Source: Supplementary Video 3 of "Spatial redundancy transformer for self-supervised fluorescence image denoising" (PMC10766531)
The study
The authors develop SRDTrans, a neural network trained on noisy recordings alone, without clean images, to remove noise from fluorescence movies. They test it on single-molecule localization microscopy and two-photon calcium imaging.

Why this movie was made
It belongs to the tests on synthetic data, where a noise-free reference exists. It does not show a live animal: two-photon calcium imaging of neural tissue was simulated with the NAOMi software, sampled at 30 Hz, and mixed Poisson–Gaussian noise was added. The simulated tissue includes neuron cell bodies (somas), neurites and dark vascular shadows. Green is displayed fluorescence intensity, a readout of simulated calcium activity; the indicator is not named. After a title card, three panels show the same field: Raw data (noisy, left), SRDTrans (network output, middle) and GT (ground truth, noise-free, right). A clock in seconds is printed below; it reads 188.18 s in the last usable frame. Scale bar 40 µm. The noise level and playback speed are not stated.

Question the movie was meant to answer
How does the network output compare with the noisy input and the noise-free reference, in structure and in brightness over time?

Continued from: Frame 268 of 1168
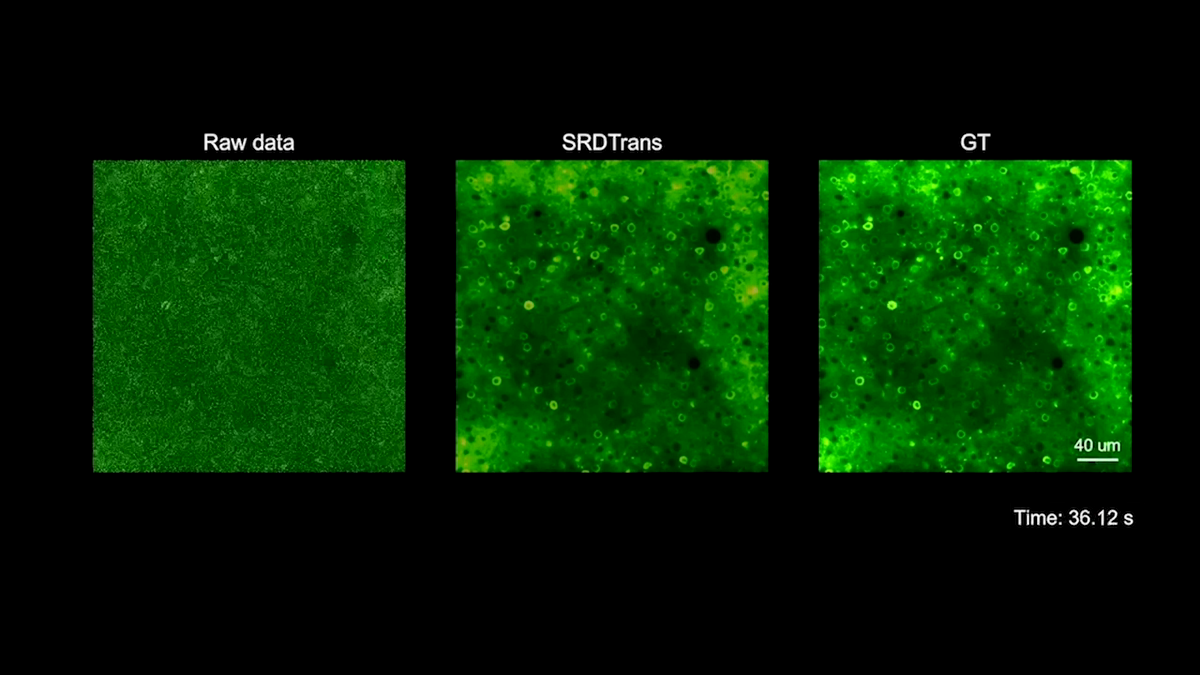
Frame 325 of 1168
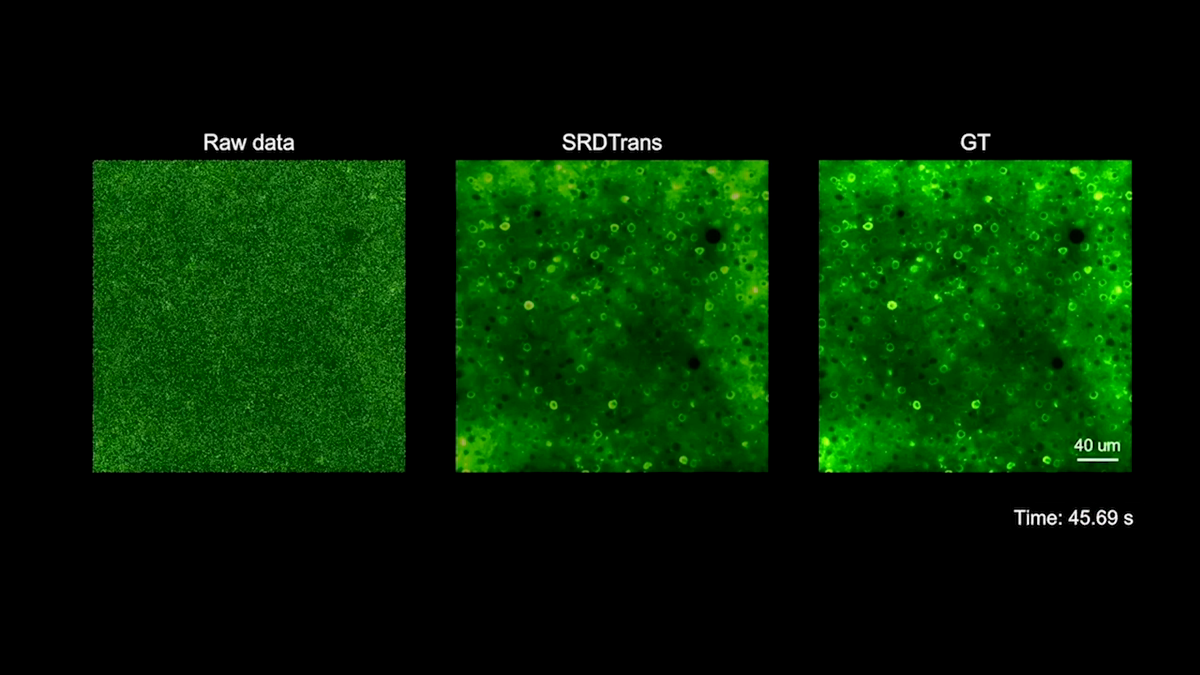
The modelled neurons go through another run of staggered calcium bursts, and this time the branches show too. The lower-left ring from 36.12 s has sunk back by 37.49 s. By 39.15 s a soma near the top flares in the reference, with a wavy process and finer threads lit up. These are probably dendrites sharing the cell's calcium rise. It dims through 42.39 s and is near baseline by 45.69 s.

At 42.39 s a soma beside the upper-right vessel and another in the lower middle are both bright. The first is a dim ring by 43.99 s; the second stays bright, then becomes a ring by 45.69 s. The slower fall could reflect longer firing rather than slower clearance. Both look filled at their peak and hollow afterwards, supporting spillover or saturation hiding the nucleus.

SRDTrans follows these flares but softens the processes and shows the peaks less brightly. Raw data shows strong flares, yet loses the fading rings.

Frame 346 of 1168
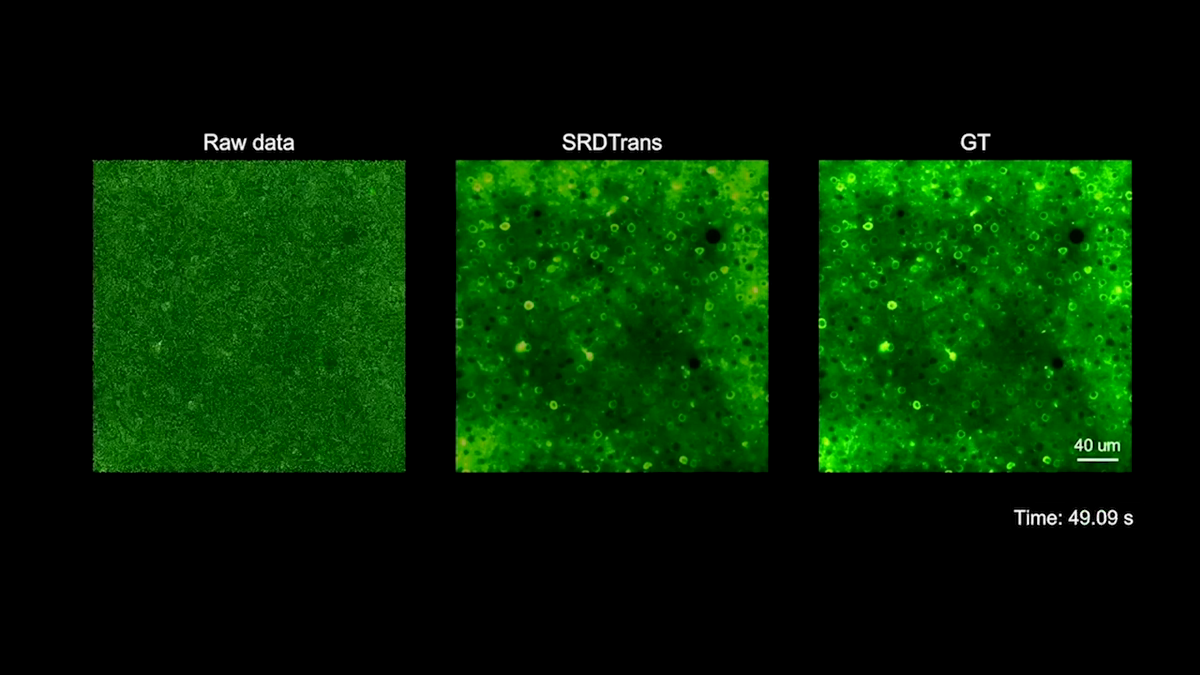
The modelled neurons show the fast-rise, slow-fall shape expected of a calcium sensor. In the reference, the soma just below the centre is near baseline at 46.35 s, fully bright with its process by 47.05 s, and still bright at 48.05 s. It shrinks back through 48.72 and 49.09 s while the process stays lit. Burst-driven calcium entry probably sets the rise, with clearance and indicator release setting the fall. No matching flare appears in its former partner by the upper-right vessel, further weakening the idea that they are linked.

A compact soma near the top flares at about 46.8 s without branches. It lies some 28 µm from the one that lit its wavy process at 39.15 s and is a different neuron. The lower-middle ring meanwhile sinks to baseline, and a soma below the steady left-of-centre cell lights between 48.05 and 48.72 s. A short streak near the top appears by 48.05 s without an obvious soma attached, probably a dendrite whose cell body lies outside the plane.

SRDTrans reproduces the central and left-hand flares and, more softly, the process and streak. Raw data shows the central flare, only hints at the left-hand one and loses the streak.

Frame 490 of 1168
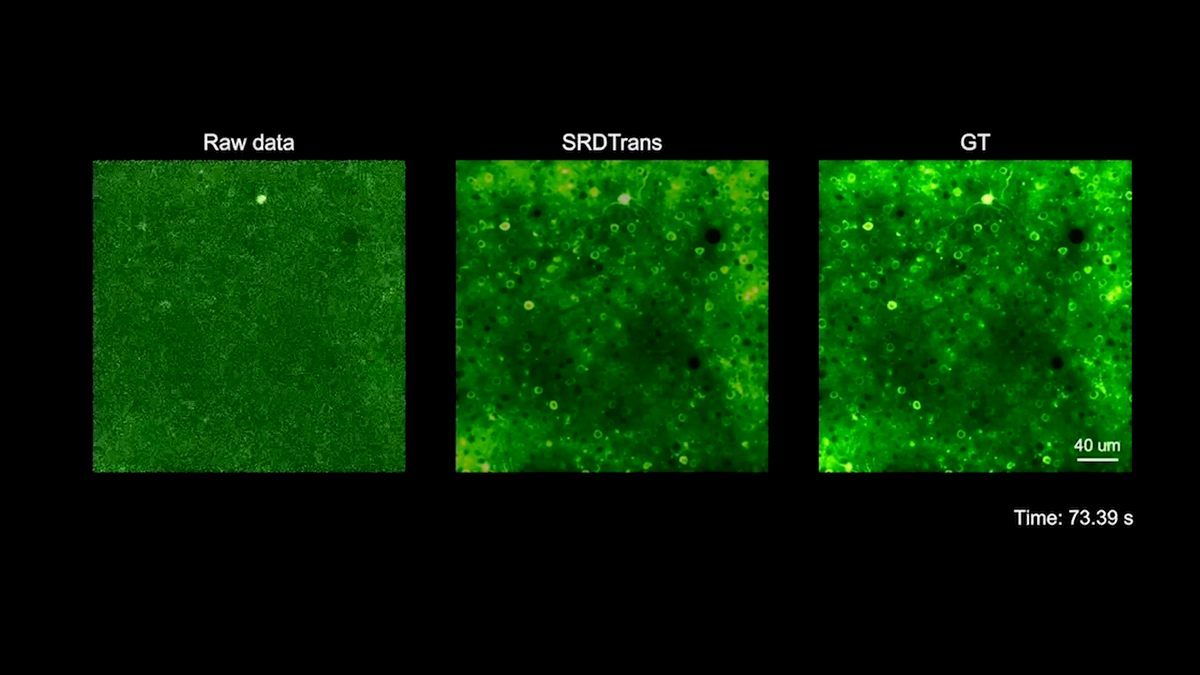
The modelled neurons burst in an early group as the neuropil brightens, fall quiet, then resume until one near the top fires strongly. In the reference the haze between somas climbs about 5% across the field by 53 s and sinks back by 61 s, while unchanging parts of the display hold. Distant regions rising together suggest a shared modelled input to the fine processes. Within this swell the cell below the steady one peaks near 51 s, an oval lower-middle ring is bright at 53.05 s, and a soma below and left of the upper-right vessel flares near 55.6 s. The vessel-side cell fires near 58.3 s, the field is quiet around 60–61 s, and the central neuron fires near 63.1 s, leaving its process faintly lit at 65.36 s.

Near 72 s the compact top soma flares without branches. At 73.39 s its neighbour, dark at 69.32 s, is bright with a wavy process and thin arcs on either side, as at 39.15 s. Re-lighting of the same branches suggests dendrites that share the cell's calcium rise. The left-of-centre soma never fades over these 24 s, favouring high resting signal.

SRDTrans recovers the flares, the haze change and the processes, but renders peaks duller. Raw data shows the top soma and loses its branches.

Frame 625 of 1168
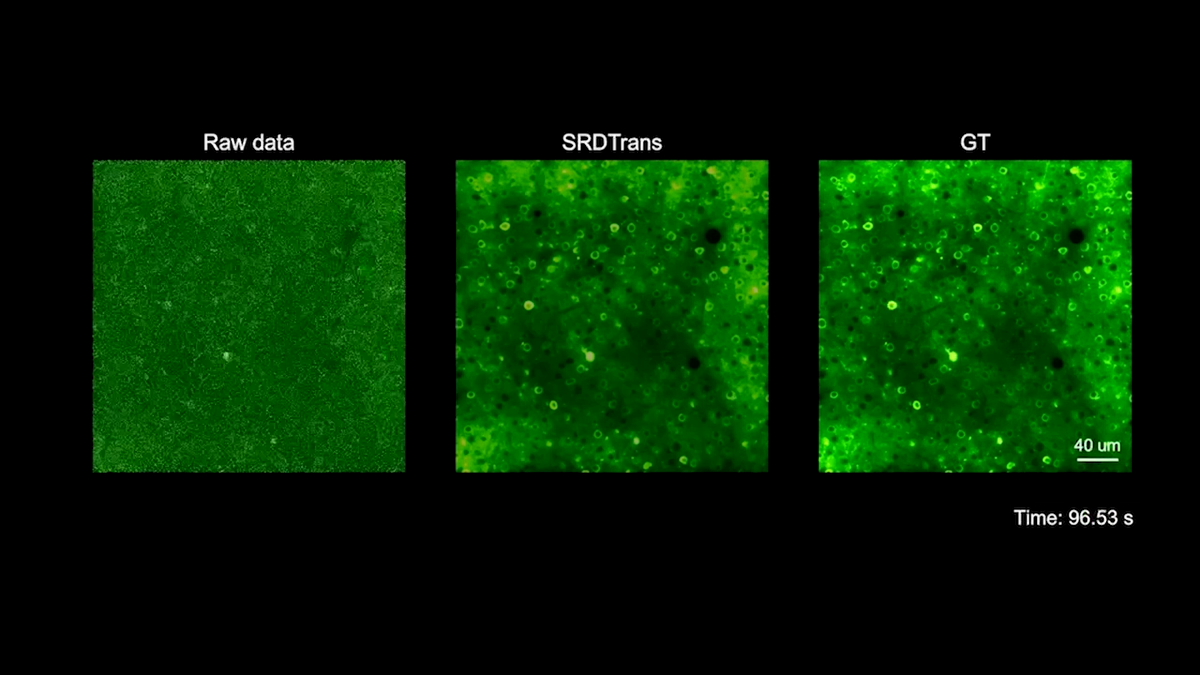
The modelled neurons keep taking turns, and several that fired before fire again. In the reference, the top soma peaks near 75 s, is down to about a third at 77.53 s and is near baseline by 81.26 s. Its branches fall in step with it, keeping about two fifths of their own peak at 77.53 s; they only seem to vanish first because bright neuropil swamps them, whereas the central cell's process stands out in the dim zone.

The central process and part of its soma are lit at 81.26 s, a lower-middle soma is bright at 84.89 s, and most of the field is quiet at 88.96 s. Near 90.7 s at least six scattered cells light together, including the soma by the lower-right vessel; chance overlap could produce this. At 92.79 s somas by the upper-right vessel and at lower right flare together, and both are gone by 96.53 s, when the central soma is bright again. The upper-right cell and its supposed central partner fire separately here, further weakening the idea of a link.

SRDTrans follows these somatic flares but renders their peaks duller. Raw data shows the strong ones, though at 96.53 s the central process is barely visible.

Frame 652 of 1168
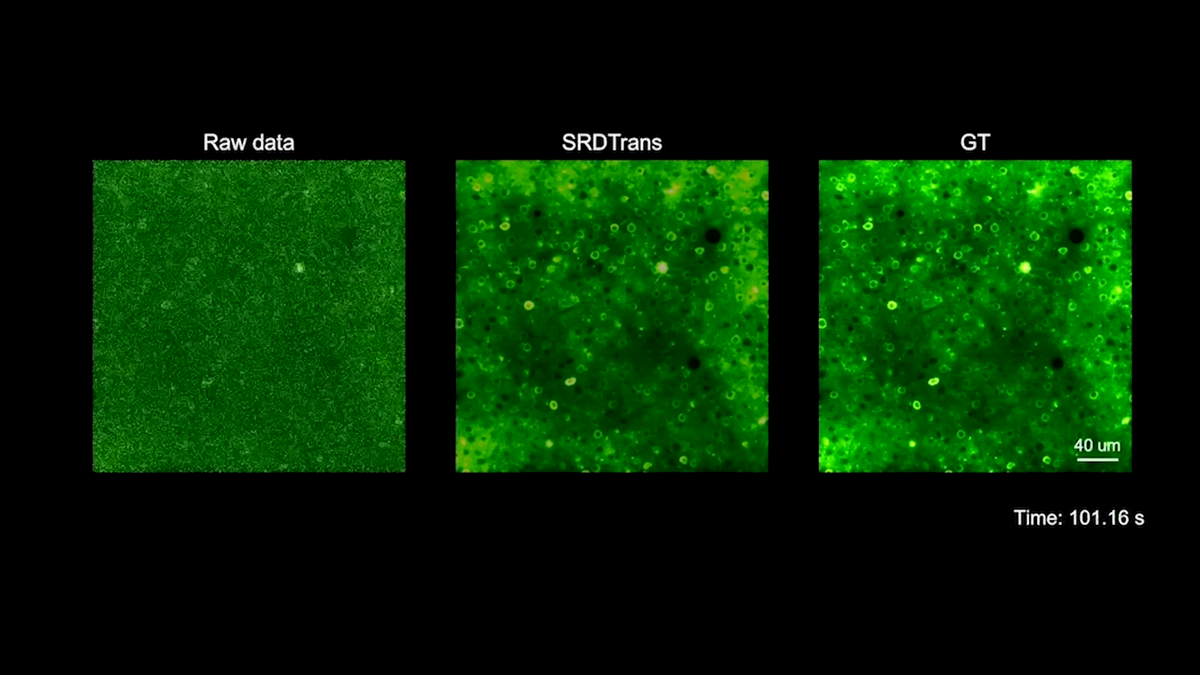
The modelled neurons hand activity from cell to cell, then several fire within one second. In the reference, the central soma fades from 97.10 s and is mostly down by 97.80 s, leaving its process faintly lit. By then the compact soma near the top, quiet at 97.10 s, has flared; it dims through 98.80 and 99.50 s. It shows no branches even at its brightest, and the branched neuron about 28 µm away stays dark. A rise within 0.7 s and a fall by half in under 2 s again fit rapid calcium entry followed by slower clearance and indicator release.

After a quieter view at 100.16 s, a soma below and left of the upper-right vessel and the oval lower-middle soma are bright at 101.16 s, with a patchy glow near the upper right, probably out-of-focus processes. The haze across the field has also risen by about 5% since 96.5 s, which leans slightly toward shared drive, though chance overlap would do for the somas. Fine threads beside the first are probably its dendrites.

SRDTrans shows both new somas but softens the threads. Raw data catches the first, only hints at the oval one, and has nearly lost the compact top soma by 98.80 s while it is still bright in the reference.

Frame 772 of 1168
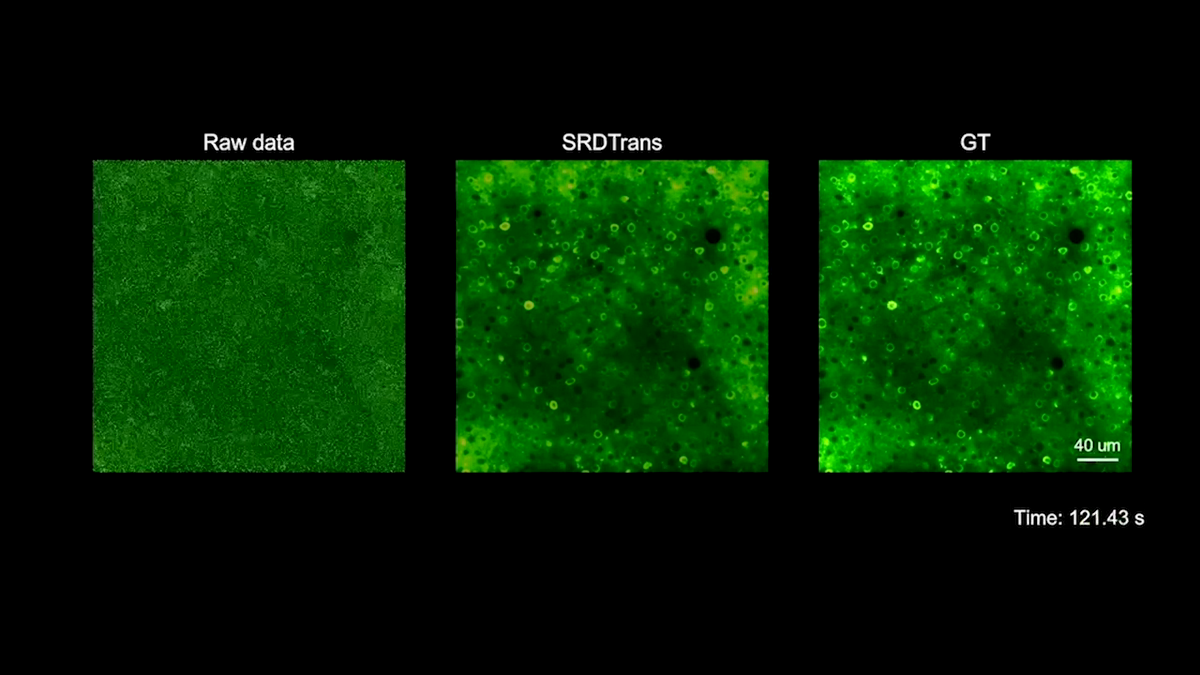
The modelled neurons fire in turn, peak together, then fall quiet. In the reference, the oval soma is dark by 104.46 s, while the one below the upper-right vessel has shrunk but still shows fine threads. A cell beside that vessel is bright at 107.86 s and down by 111.43 s, when the branched top soma and the central soma are both near their peaks. As these two fade, other somas scattered across the field join near 113 s, one of them close to the right edge. Around 114.5 s the top cell is below half its peak with its branches sinking alongside, and the central cell keeps only a trace around its process, as calcium clearance and indicator release would predict. The top and central cells fired separately before, so their overlap could be chance as easily as shared drive.

A small soma beside the lower-right vessel lights at 107.86 s and again at 118.13 s, suggesting two bursts. By 121.43 s only the resting pattern remains and the haze has dimmed too, with the left-of-centre soma unchanged.

SRDTrans follows these events, including the small soma, but dulls the peaks and softens the branches. Raw data clearly shows only the strongest flares.

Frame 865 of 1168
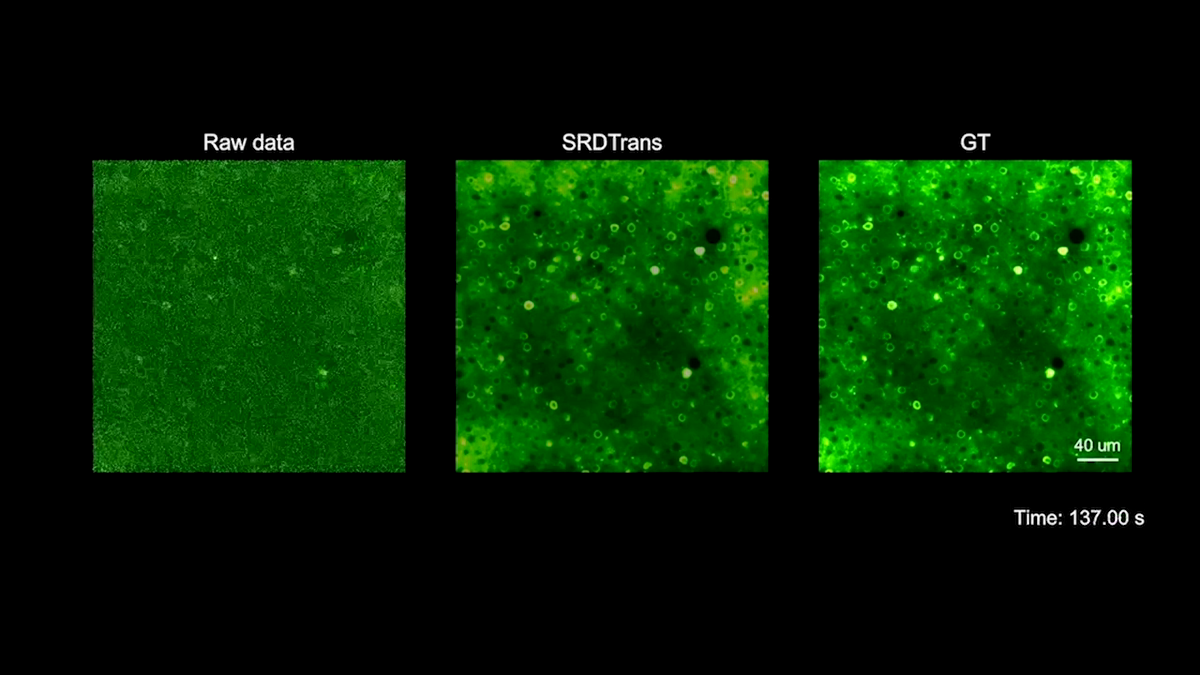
The modelled neurons leave their lull and fire in staggered bursts, ending with several cells active together. In the reference, the soma left of the upper-right vessel, a lower-middle soma and a lower-left ring are bright at 126.67 s. The first and last are down by 129.30 s, while the lower-middle cell stays bright and is a dim ring by 131.67 s, perhaps after longer firing. The central soma and its process flare at 129.30 s and have faded by 134.37 s. A blurred patch near the upper right peaks around 132 s, probably an out-of-focus cell or processes.

The vessel-side cell has now fired every 15–19 s since 12.4 s, the central one on a similar interval, and the lower-middle one about every 42 s. Such regularity suggests each modelled neuron keeps its own pace, which would explain the repeated pairing of the first two without a link.

By 137.00 s a neighbour below and left of the vessel-side cell, the soma by the lower-right vessel, another further left and threads in the upper-right corner are bright. The haze has risen about 6% since 121.43 s, so shared drive is possible, as is chance.

SRDTrans shows the main somatic flares, but duller. Raw data keeps the strongest, some only faintly at 137.00 s.

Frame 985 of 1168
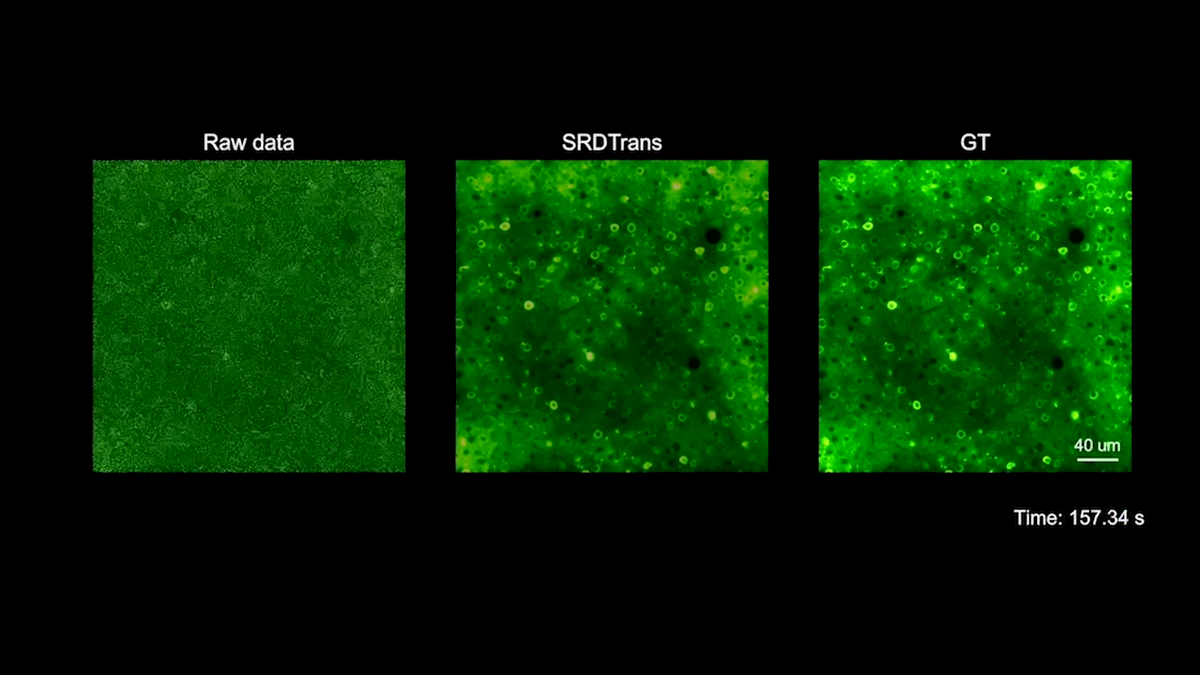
The modelled neurons leave their shared peak and return to taking turns. In the reference, the somas bright together at 137.00 s are down by 140.40 s, fitting calcium clearance and indicator release. At 143.87 s the vessel-side soma at the upper right flares, about 17 s after its last burst, with others at lower left and near the right edge.

Two neurons near the top take turns. The compact one is bright without branches at 140.40 s and quiet by 143.87 s. The branched one, dark until then, is at about half its peak at 147.27 s, with part of its wavy process already lit, and peaks near 149 s, some 37 s after its previous burst. At 150.57 s its soma is fading while the process and arcs stay bright. So its branches rise with their own soma and slightly outlast it, as expected if calcium clears more slowly in those dendrites or if the brightest part of the soma's signal is clipped. A cell below the steady left-of-centre soma follows at 153.94 s, then the central soma from 157.34 s. Views about 3.4 s apart may miss whole bursts.

SRDTrans follows these somas but softens the branches. Raw data shows the strongest flares, reducing the central soma to a faint trace at 157.34 s.

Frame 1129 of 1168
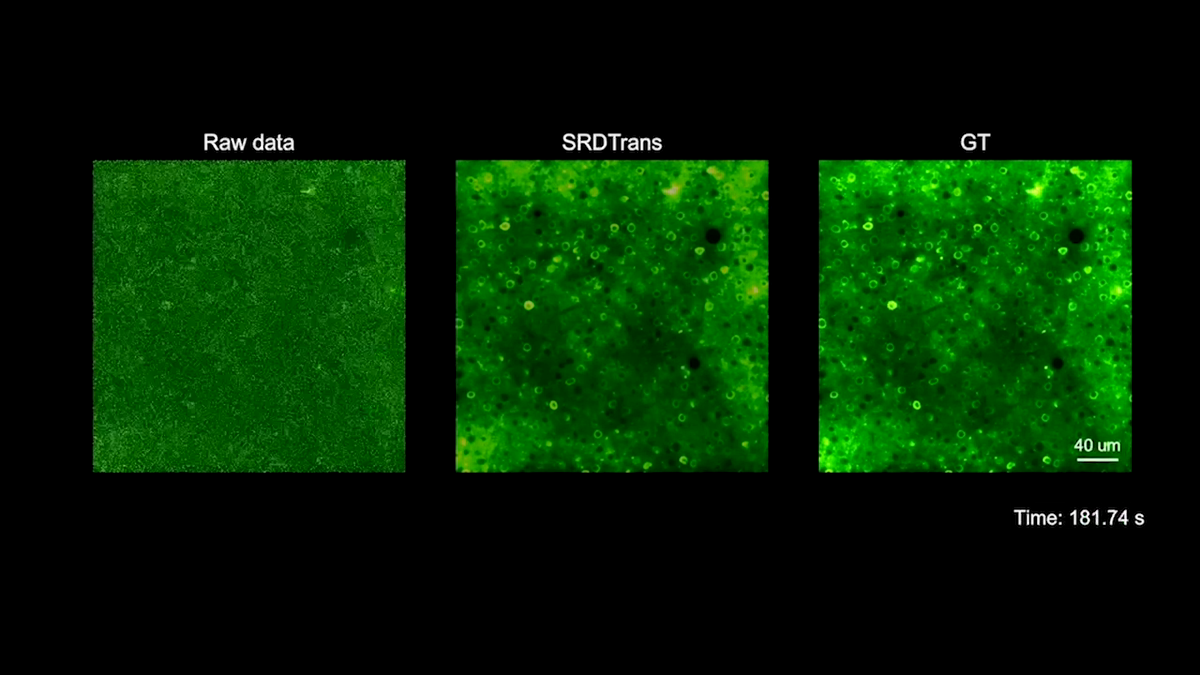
The modelled neurons peak together once more, then return to scattered bursts. In the reference, somas below-left of the upper-right vessel, beside the lower-right vessel and at upper left are bright at 161.51 s, the first with fine threads that are probably its dendrites. All are largely down by 165.47 s, and the haze swells by about 2% and falls over the same seconds, so this brief peak could be common drive or chance overlap.

A lower-middle soma is bright and filled at 169.54 s and a ring at 173.51 s, about 43 s after its previous burst, again keeping its own pace. The central soma flares near 174 s and leaves only its process faintly lit by 177.74 s, fitting calcium clearance. Another soma lit at 169.54 s lies about 20 µm above the one from 161.51 s, so several neurons share the area below and left of the upper vessel. An irregular patch near the top, bright at 181.74 s, lacks a ring and is probably processes or an out-of-plane cell; the compact soma fading beside it at 157.34 s, about 8 µm away, is probably a separate neuron.

SRDTrans shows these events, with duller peaks and softer threads. Raw data shows the strongest flares and part of that patch, but misses the upper-left soma.

